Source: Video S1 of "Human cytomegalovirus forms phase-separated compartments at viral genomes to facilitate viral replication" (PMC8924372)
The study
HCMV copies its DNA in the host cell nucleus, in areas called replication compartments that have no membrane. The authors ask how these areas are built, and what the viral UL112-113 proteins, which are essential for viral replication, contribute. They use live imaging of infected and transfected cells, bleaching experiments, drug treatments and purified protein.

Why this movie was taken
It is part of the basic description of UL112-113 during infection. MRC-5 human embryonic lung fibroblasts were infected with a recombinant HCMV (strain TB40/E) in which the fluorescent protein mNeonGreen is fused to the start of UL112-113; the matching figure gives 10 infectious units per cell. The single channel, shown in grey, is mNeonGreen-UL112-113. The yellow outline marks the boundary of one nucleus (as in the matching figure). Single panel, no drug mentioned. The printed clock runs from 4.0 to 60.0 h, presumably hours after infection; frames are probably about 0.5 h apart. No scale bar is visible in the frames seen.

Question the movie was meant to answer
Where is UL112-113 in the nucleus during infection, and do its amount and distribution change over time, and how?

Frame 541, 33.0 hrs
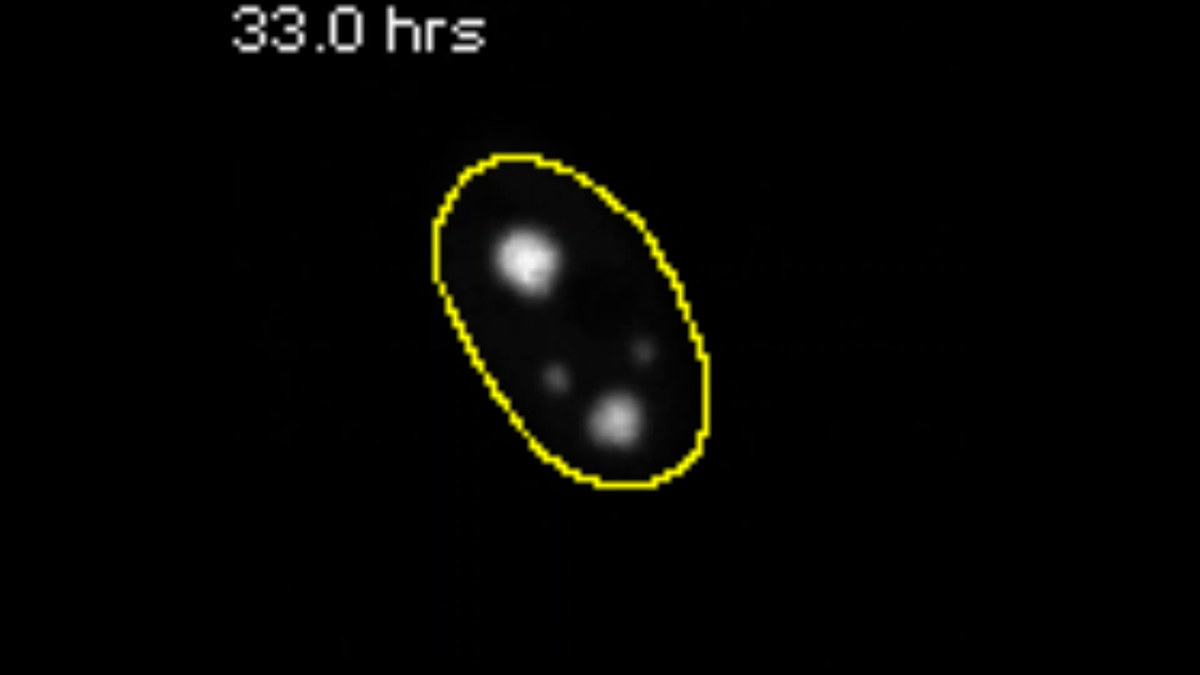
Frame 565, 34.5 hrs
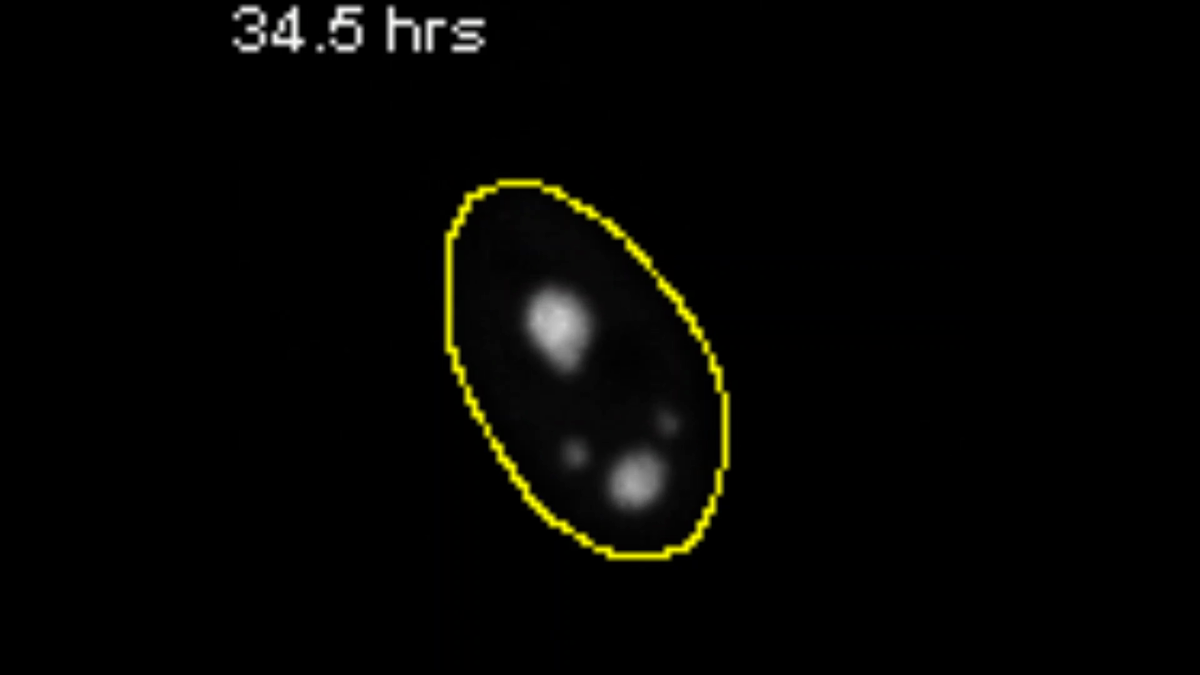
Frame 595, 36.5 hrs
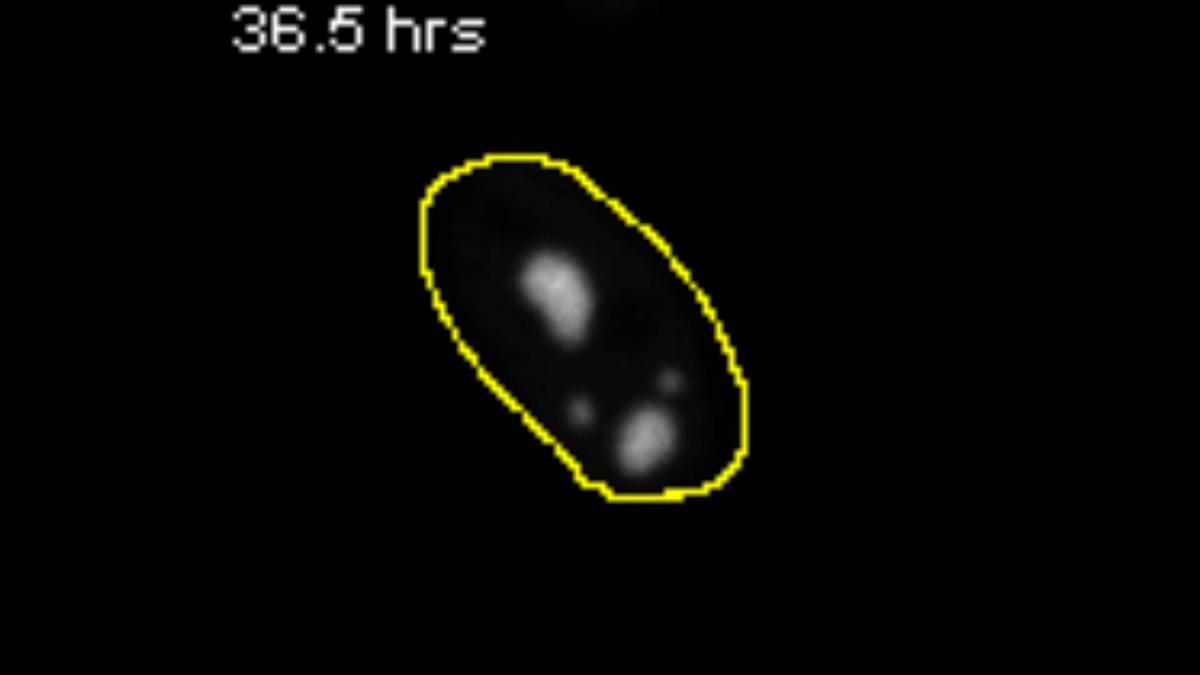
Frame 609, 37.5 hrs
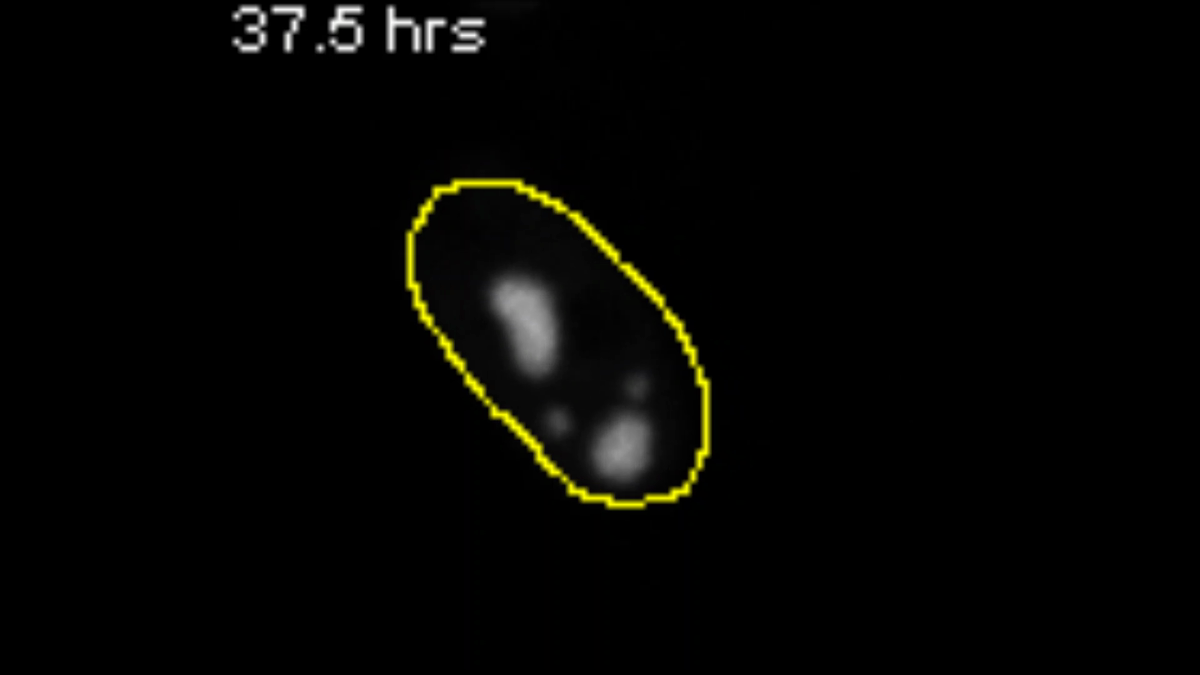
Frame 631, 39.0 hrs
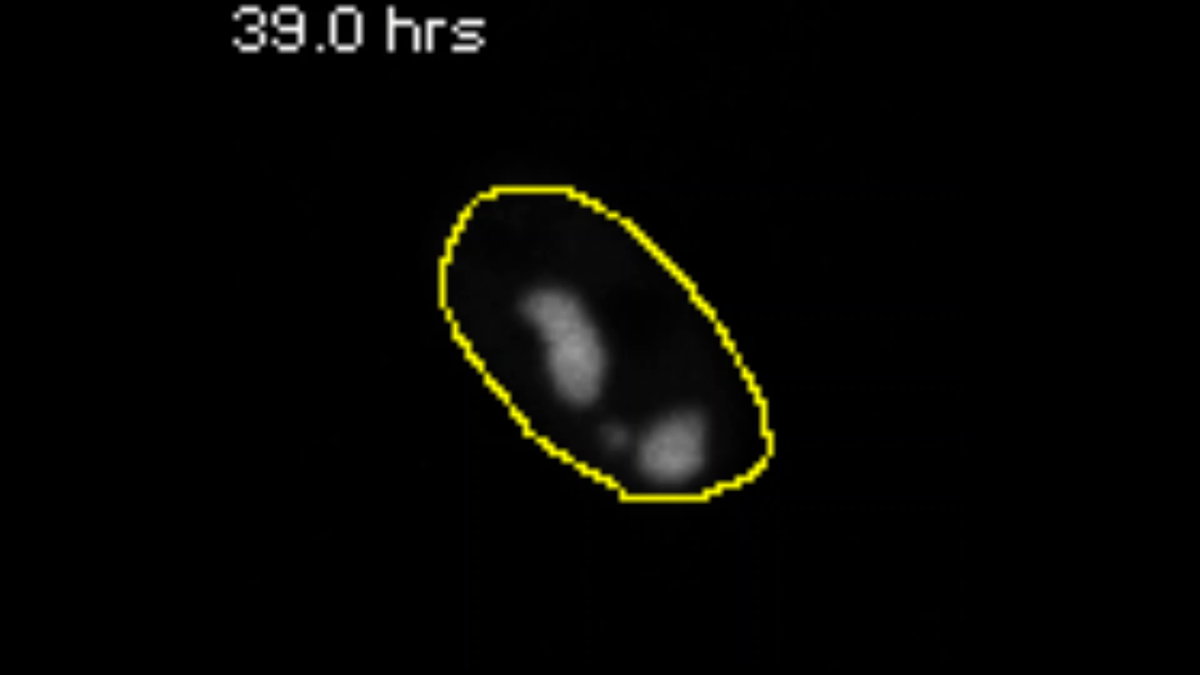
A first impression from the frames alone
Two bodies of different size lose roundness within about an hour of each other. Seen: the larger body is slightly uneven at 33 h and lobed by 34-34.5 h. The clearly smaller second body is non-round by 35 h and oval by 36.5 h. Neither shows a visible fusion beforehand. Inference: a pure size threshold predicts that the larger body changes first and the smaller only when it reaches that size. Near-synchrony at different sizes instead suggests a nucleus-wide trigger, such as onset of viral DNA synthesis, a kinase-driven change in the protein or chromatin remodelling. Other work reports loss of roundness near 30 h and its dependence on viral DNA replication (PMC9147375); coordination between bodies within one nucleus would add to that.

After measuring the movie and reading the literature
Two viral bodies turn irregular hours apart
In the one infected nucleus followed, both viral DNA-copying bodies began to stretch at about 34 to 36 hours, but only the larger stayed misshapen; the smaller became compact again and turned lastingly irregular hours later, at about 43 to 44 hours.

Cytomegalovirus copies its DNA in nuclear bodies that begin as round droplets and become irregular. The first reader saw two bodies of different size lose roundness within about an hour and inferred a nucleus-wide trigger. What follows rests on one outlined nucleus. The tests that would settle cause (labelled viral DNA in living cells, inhibitor, bleaching of each body, depth, many nuclei) cannot be run on this movie.

The synchrony has a real basis. Measured as elongation, the larger body departs at 34-35 h and the smaller at 36 h, a gap of 1-2 h in 9 of 9 settings. No fusion or jump in signal precedes the larger body's change.

But only the larger body stays changed. The smaller is oval from 34.5 to 37.5 h (aspect ratio up to 1.36, steady axis) with circularity near baseline, and is back to 1.16 at 38 h. It then takes in two satellite foci, at 38.5 and 39.5 h, and is compact again by 41 h. During 40.5-42.5 h its circularity is 0.93-0.99, against 0.57-0.62 for its companion. By outline measures its irregularity begins 5-17 h after the larger body's, later in 27 of 27 correlated comparisons, typically at 43-44 h. The date is soft: circularity partly recovers at 49-52.5 h.

Two controls support this. Both bodies were equally oval at 23.5-25.5 h and round at 26 h, and the larger body's picture, shrunk and blurred to the smaller's size, still scores as irregular. The main weakness is that recovery before the mergers rests on one frame, so a shared trigger masked by mergers is not excluded. A common size limit alone also fits poorly, since the smaller body stayed compact well past the area at which the larger changed. Brightness falls in both bodies, from different times, with bleaching uncontrolled. A neighbouring pair of unequal bodies is only suggestive.

The best reading is that the bodies did not become lastingly irregular together; why is untested. Source figures are split on whether each body's own DNA synthesis decides: Fig. 5C shows a replicating large body with a small round focus lacking visible label, whereas Fig. 6A shows all four bodies of a nucleus labelled.

Fig. 1B prints this same nucleus, with the two shapes side by side at 40 h, but I found no per-body timing. The nearest paper, a herpes simplex review, already says compartments in one cell differ in size and shape. What remains is a small, unremarked time course.

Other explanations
(a) Nucleus-wide trigger at 34-36 h with a body-specific response, body 2's being masked or reset by its mergers. For: AR onsets 1-2 h apart in 9 of 9 settings. Against: AR down at 38 h before contact (one frame), equal ovality reversed at 23.5-26 h, no circularity change in body 2. About 20%; not excluded.
(b) Common size threshold alone. For: larger body first. Against: body 1 changed at about 2,700-2,900 px, while body 2 stayed compact from 2,870 px (39 h) to about 4,000 px (circularity 0.95 at 42 h); mergers and projection confound this. About 10%.
(c) Artefact. Blur hiding lobes in the small body: against, the shrink-and-blur control. Shared smear or uniform squeezing: against, long axes differ (+18 to +43 v -29 to -43 degrees). Tilt in depth: not testable. About 10% for the oval phase.
(d) Unseen fusion starts body 1's lobing: no partner and no signal step; an out-of-focus partner not excluded. About 10%.
(e) Dilution clock. Both bodies dim and converge near 110 at about 40-41.5 h, a shared feature in favour of (a); but the decline starts at 32.75 h (CI 32-33.5) in body 1 and 29.25 h (28.75-30.6) in body 2, with the area-normalised fit for body 2 unconstrained (28.25-36). Bleaching and depth uncontrolled.

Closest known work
Nearest: PMC6546242 (passages opened; HSV-1 review), section "Are all RCs created equal?": within single cells not all compartments are the same size and shape. Same: heterogeneity inside one nucleus. Differs: another virus, no timing of shape loss. What is left as new is only a time course of unequal shape loss in one HCMV nucleus.
PMC8924372 (source, opened): round-to-irregular change dependent on viral DNA replication; pooled values; Fig. 1B shows this nucleus.
PMC9147375 (opened, same group's review): roundness lost around 30 hpi, put down to internal interactions overcoming surface tension; no within-nucleus comparison in the passages read.
PMC8473285 (opened, adenovirus): sphericity falls with time as volume rises, larger mergers end less spherical; no within-nucleus timing in the passages read.
PMC10053344 (opened, mouse CMV): maturation not synchronous within the cell population; between cells, not between bodies.

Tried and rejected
Near-synchrony as a shared lasting transition: AR onset is close (1-2 h, 9 of 9 settings) but body 2 recovers; kept only as rival (a). Noise or threshold choice as source of the oval phase: rejected. Blur hiding lobes: rejected. Saturation: none seen. Synchronous dilution: not established. Neighbouring pair as a clean second case: downgraded, because its compact body is oval (AR to 1.41), its partner cropped or two-lobed, and the shared nucleus unproven. Earlier wording '5.5-8.5 h' replaced by the range over settings. Checks failed and were corrected; a check printed its table before failing at saving.

